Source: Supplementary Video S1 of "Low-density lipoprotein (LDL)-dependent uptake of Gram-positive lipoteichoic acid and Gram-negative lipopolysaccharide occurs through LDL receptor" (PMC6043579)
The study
The authors add fluorescently labelled bacterial lipids, lipoteichoic acid (LTA, Gram-positive) or lipopolysaccharide (Gram-negative), to cultured human HepG2 hepatocyte-like cells (a hepatocellular carcinoma line), and test how PCSK9, lipoproteins and lipoprotein receptors affect how the cells handle them.

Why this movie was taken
It is part of the basic description of how HepG2 cells handle LTA. Live cells were treated with 10 µg/mL LTA from Enterococcus hirae labelled with BODIPY 630/650 and imaged by confocal microscopy. The only signal is labelled LTA; the dye is far-red, and green is a pseudo-colour chosen to enhance contrast between intensities. No nuclear or membrane marker is mentioned. Single panel, shown inside a three-dimensional grid box. Time-point 1 is 3.5 h after treatment, then one every 30 min until 6 h; no clock is printed, and the file repeats many frames. Grid spacing is not given; no scale is known. The serum used for this movie is not stated.

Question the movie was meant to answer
Where is labelled LTA signal found on or in the cells, and does its intensity or distribution change between 3.5 and 6 h?

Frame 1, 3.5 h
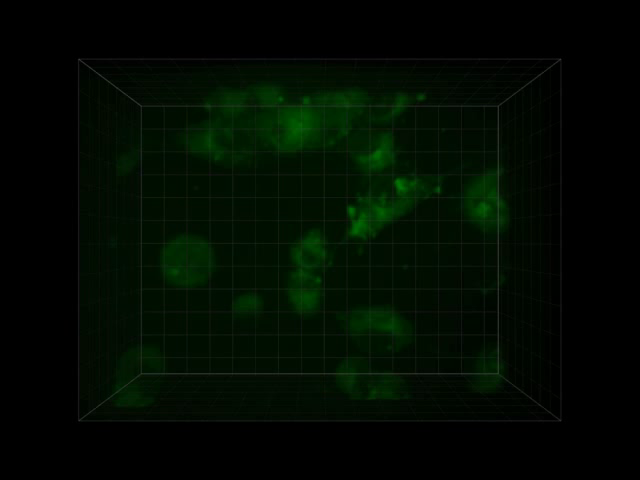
HepG2 cells keep several hepatocyte traits, including LDL receptors that bring lipoproteins in through clathrin-coated pits and pass them to endosomes and lysosomes. LTA is an amphiphile, a glycolipid anchor carrying a polyglycerolphosphate chain. In other work it binds serum lipoproteins, so it could enter as their cargo, and PCSK9, which sends LDL receptors for degradation, could limit that route. LTA might also bind other receptors or insert its lipid anchor directly into the plasma membrane. This movie tests no receptor; it asks where LTA sits and whether its load changes between 3.5 and 6 h.

By 3.5 h the cells have already accumulated LTA, since they stand out from the dark spaces between them, both singly and in a crowded group. Their loads differ: one elongated cell carries dense clumps, many at its margins, while a rounded cell holds an almost even haze with one brighter spot. Another has a ring of signal around a dim centre, which may be LTA in the cytoplasm around an unlabelled nucleus, though a surface coat could look similar. The bright spots are probably endosomes or lysosomes, but surface aggregates remain possible without a membrane marker. Binding and early uptake preceded this frame, so their kinetics cannot be read here.

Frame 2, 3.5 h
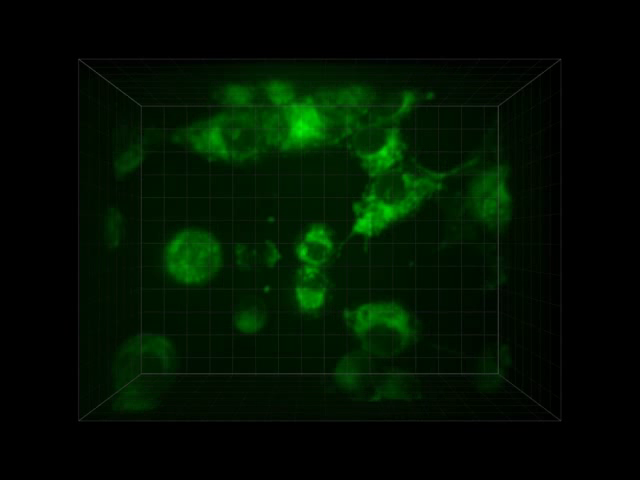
The HepG2 cells now show labelled LTA mainly as a broad, granular zone around dim, rounded voids that are probably nuclei. Several cells have these voids, including the elongated one, and the signal is often heaviest on one side. A surface coat would form a thin rim or spread across the whole cell, so this pattern makes the earlier surface-coat alternative less likely and favours LTA inside the cytoplasm, probably in endosomes and lysosomes gathered near the nucleus. Membrane-inserted LTA reaching other organelles could look similar. Thin cell processes also carry signal, so some LTA may lie in or near the plasma membrane.

Nearly every cell is brighter, most by about two- to threefold, and the elongated cell's marginal clumps are less distinct. The attached cells have all shifted together, so this is probably the second sampled time-point, near 4.0 h, with the field slightly repositioned. Continued uptake could add to the rise, but steady uptake since LTA was added would raise the load by only about one seventh in 30 min. A late acceleration is possible; a change in focus or signal collection is likelier to supply much of the jump, so no uptake rate follows.

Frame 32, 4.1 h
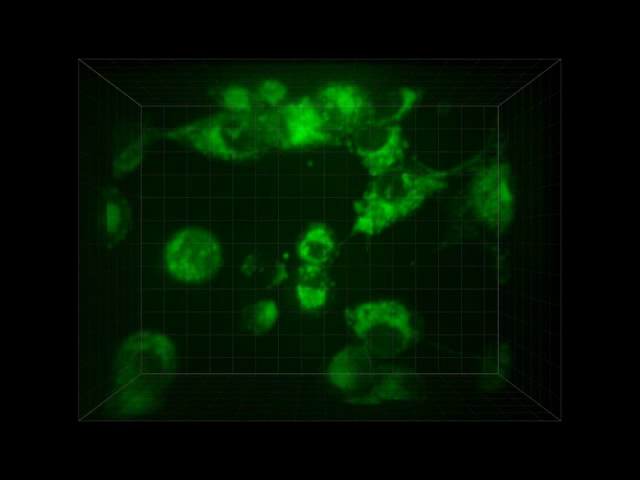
Most HepG2 cells gain LTA signal over what is probably one 30-min sampling step, while the probable nuclei stay dark; summed over the field, cell signal rises by roughly a quarter. The cells add LTA in the same cytoplasmic zones: the elongated cell and the stacked pair keep their LTA-rich areas on the same side of these voids, and even the larger clusters stay in place while only the finest texture differs. This fits a lasting perinuclear store of endosomes and lysosomes, though single organelles cannot be followed at this interval.

Load does not change evenly. The stacked pair and crescent-shaped cell gain about 20 to 30%, a granular cell in the crowded group, the small rounded cell and several dim cells near the edges of the volume gain half as much again or more, but the elongated, large rounded and brightest crowded cells gain under 10%. The well-loaded cells may be near a balance between uptake and recycling or breakdown, while others still accumulate LTA. The small rounded cell also moved, and the new signal in the crowded cell could partly reflect a change in height or focus. More puncta are distinct beside the crowded group; they could be peripheral endosomes or LTA aggregates at the surface.

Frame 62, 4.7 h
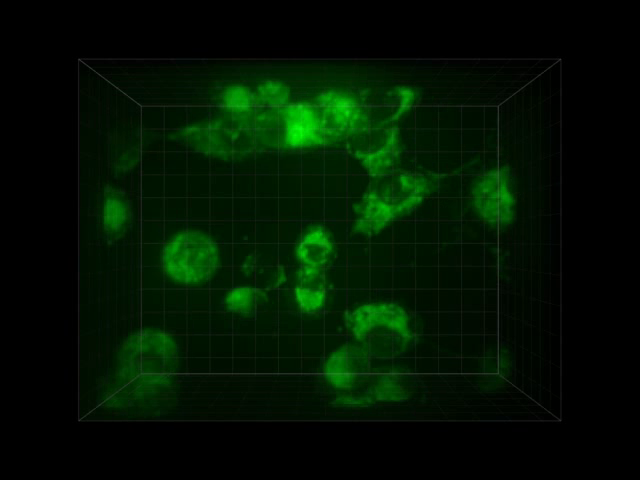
The HepG2 cells hold their LTA without a shared rise in load; thin, spread cells now dim while several rounder or weakly loaded cells gain. The elongated cell, its neighbour and the spindle-shaped cell beside the crowded group lose about 20 to 30% of their signal and look blurred, whereas a small cell at the volume's edge and a rounded cell below the crescent-shaped one gain more than half. The split follows cell shape, so a small change in focal height that favours taller cells is more likely than many flat cells degrading LTA at once, though both, and continued uptake in the brightening cells, remain possible.

The stacked pair and the crescent-shaped cell keep their dense cytoplasmic stores beside dim probable nuclei, which supports lasting retention, and the brightest crowded cell stays heavily loaded. The elongated cell's fine processes fade or shorten, through retraction or that same focal change. The small rounded cell shifts by more than half its width and its LTA-rich side is now on the opposite side, more like a loosely attached cell rolling than organelles migrating. Isolated puncta between cells disappear, so these were probably mobile aggregates or debris that drifted, were captured or left focus.

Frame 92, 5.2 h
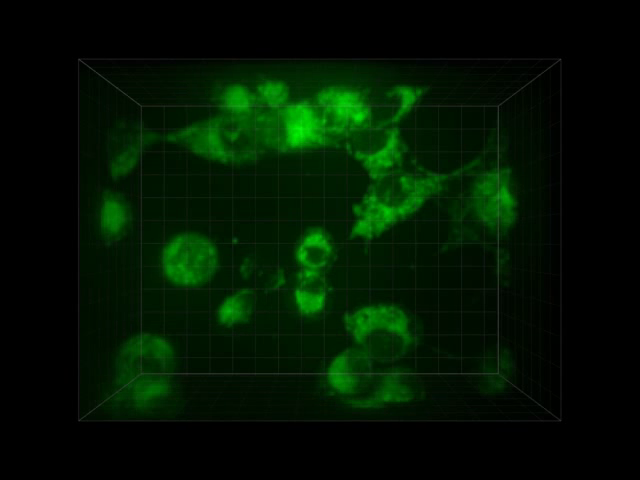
The HepG2 cells keep their perinuclear LTA stores, while thin, spread parts of several cells come back into view. The spindle-shaped cell brightens again and its tapered process reaches toward a cell at the volume's edge. The elongated cell recovers much of its signal, its process is clearer, and the edge cell it points to again shows a faint, broad skirt with fine extensions, probably lamella near the substrate. Regained signal in so many thin regions fits a small focal change better than new uptake, though cell spreading could add to it. The earlier dimming of the spindle-shaped and elongated cells was therefore probably mostly not LTA loss.

The cells that had been gaining do not fall back as the thin cells recover: the small edge cell, the granular crowded cell and a rounded cell above the group keep their higher load. Focus alone explains this less well than continued uptake in weakly loaded cells, although a cell that rounds up could also look brighter. The stacked pair and crescent-shaped cell, which change little, argue against rapid net gain or clearance in well-loaded cells. In the granular crowded cell, bright clumps shift to one side, probably through vesicle movement or clustering. The small rounded cell moves and becomes more tapered but keeps its lopsided load, consistent with a loosely attached cell turning or changing shape.

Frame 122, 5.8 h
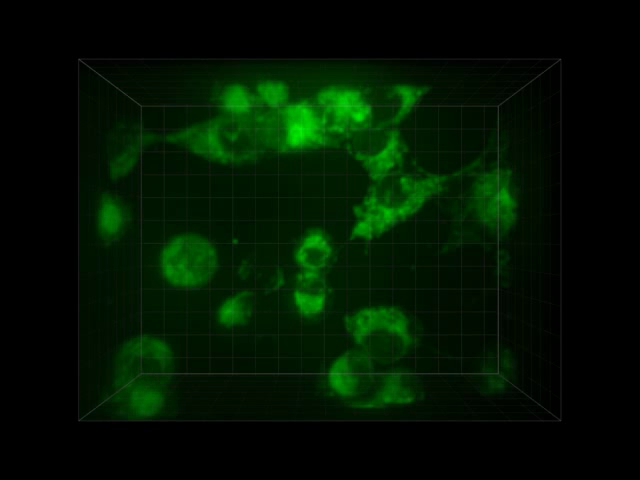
The HepG2 cells hold a nearly steady LTA load late in the series, with stores still packed beside the dim probable nuclei. The stacked pair, crescent-shaped cell and elongated cell keep the same lopsided distribution, so any continuing uptake is probably close to balanced by recycling, breakdown or dilution within the cell. Stable signal alone cannot separate that balance from simple retention, because the dye may outlast intact LTA.

Several cells dim slightly, the edge cell's thin skirt fades again, and the rounded cell's mottling softens. Such mild, shared changes fit focus or bleaching at least as well as LTA loss. The small tapered cell now stays in place with its fine extension, so it is probably at least partly attached. Next to the ring-like cell, a hazy neighbour becomes a more compact, rounded body, perhaps through rounding or a change in height. No bright nuclear pool appears, so LTA remains mainly in the probable cytoplasm.

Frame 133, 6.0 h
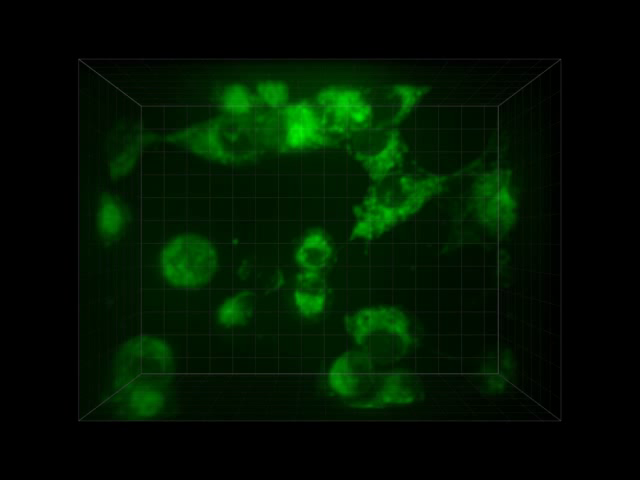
The HepG2 cells show no change in LTA load or position. The stacked pair, crescent-shaped cell and elongated cell keep the same granules around the same dim voids, and even the faint puncta between cells stay put. Because vesicles and loose aggregates would normally shift over 30 min, this is a repeat of the last time-point, so it adds no independent evidence for a plateau. It matches the paper's separate rotating reconstruction of this field at 6 h, in which the pair, crescent-shaped cell and elongated cell show dim voids from both faces. That supports LTA in the cytoplasm around unlabelled nuclei.

At the end of the series, LTA still lies mainly in granular cytoplasmic zones beside probable nuclei. Most cells gained signal early; the well-loaded cells then stayed near a plateau, while several weakly loaded cells kept gaining and ended well above their second-view level. That pattern fits uptake followed by retention, probably in endosomes and lysosomes, but neither those compartments nor the entry route was tested. Cells still differ in load, perhaps through differences in receptor levels, attachment or cell state, although their height in the volume also affects how bright they look.

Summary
HepG2 cells take up or bind LTA, an amphiphilic bacterial glycolipid, and hold it for hours. It could enter on lipoproteins through LDL receptors, by other receptors or by inserting into membrane; this movie cannot separate these routes. In other work, PCSK9 lowered LTA uptake by HepG2 cells (PMC6646337).

The file holds six distinct views, so those labelled 3.5, 3.5, 4.1, 4.7, 5.2 and 5.8 h are probably the 3.5, 4.0, 4.5, 5.0, 5.5 and 6.0 h samples, and these times are used below. At 3.5 h the cells already carry LTA, as haze, rings and, in the elongated cell, clumps near its margins. By 4.0 h nearly every cell is brighter, most by two- to threefold, and granular LTA surrounds dim, probable nuclei. That jump exceeds what steady uptake would add in 30 min, so an imaging change probably contributes. From 4.0 to 4.5 h most cells gain again, by about a quarter overall.

From 4.5 to 6.0 h well-loaded cells (stacked pair, crescent-shaped, elongated and brightest crowded) keep lopsided or dense stores with little lasting gain, as expected of clustered endosomes and lysosomes, though no marker identifies them. Several weakly loaded cells brighten to 5.0 or 5.5 h and keep most of the gain. Thin cells dim at 5.0 h and mostly recover by 5.5 h, probably through focus. The small tapered cell moves and changes shape. The view labelled 6.0 h repeats the last time-point. Overall, the cells retain LTA without clear net clearance.

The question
Partly answered. LTA lies mainly in granular cytoplasmic zones around or beside dim, probable nuclei, best seen in the stacked pair, crescent-shaped cell and elongated cell from 4.0 h on. A rotated 6 h view of the same field shows these voids from both faces. LTA also labels thin processes, where membrane and cytoplasm cannot be separated, and no bright nuclear pool appears. Signal rises between 3.5 and 4.5 h; field totals then stay within about 10%, because well-loaded cells level off while several dim cells gain. The first jump is the least certain part of the rise. The movie cannot identify the compartment, prove that the dye still marks intact LTA, or measure uptake.

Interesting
1. The large rounded cell stays round and almost constant in size from 3.5 to 6.0 h, with mottled LTA from 4.0 h and no clear nuclear void; the 6 h side view shows it standing taller than its flat neighbours. It could be arrested in mitosis, dying or loosely attached; a normal mitosis would usually be shorter. Confidence is high for the shape, low for the cause. DNA, tubulin and viability dyes would test this.

2. Thin LTA-bearing processes extend from the elongated cell toward the edge cell, and from the spindle-shaped cell toward another (4.5 and 6.0 h). They may be retraction fibres, filopodia or bridges carrying LTA. Confidence is moderate that they are cell processes, low for transfer. Membrane and actin labels, faster imaging and co-culture with unloaded cells would test this.

3. Weakly loaded cells catch up while well-loaded cells level off: the granular crowded cell ends at 1.8 times its 4.0 h signal and a small edge cell at more than five times, whereas the stacked pair and the elongated cell stay within about 12% of theirs. Saturating uptake, different receptor levels, or cells rounding up or moving into better focus could cause this. Confidence is moderate for the pattern, low for the cause. Whole-cell quantification with a volume marker and LDL-receptor and lysosome labels would test it.

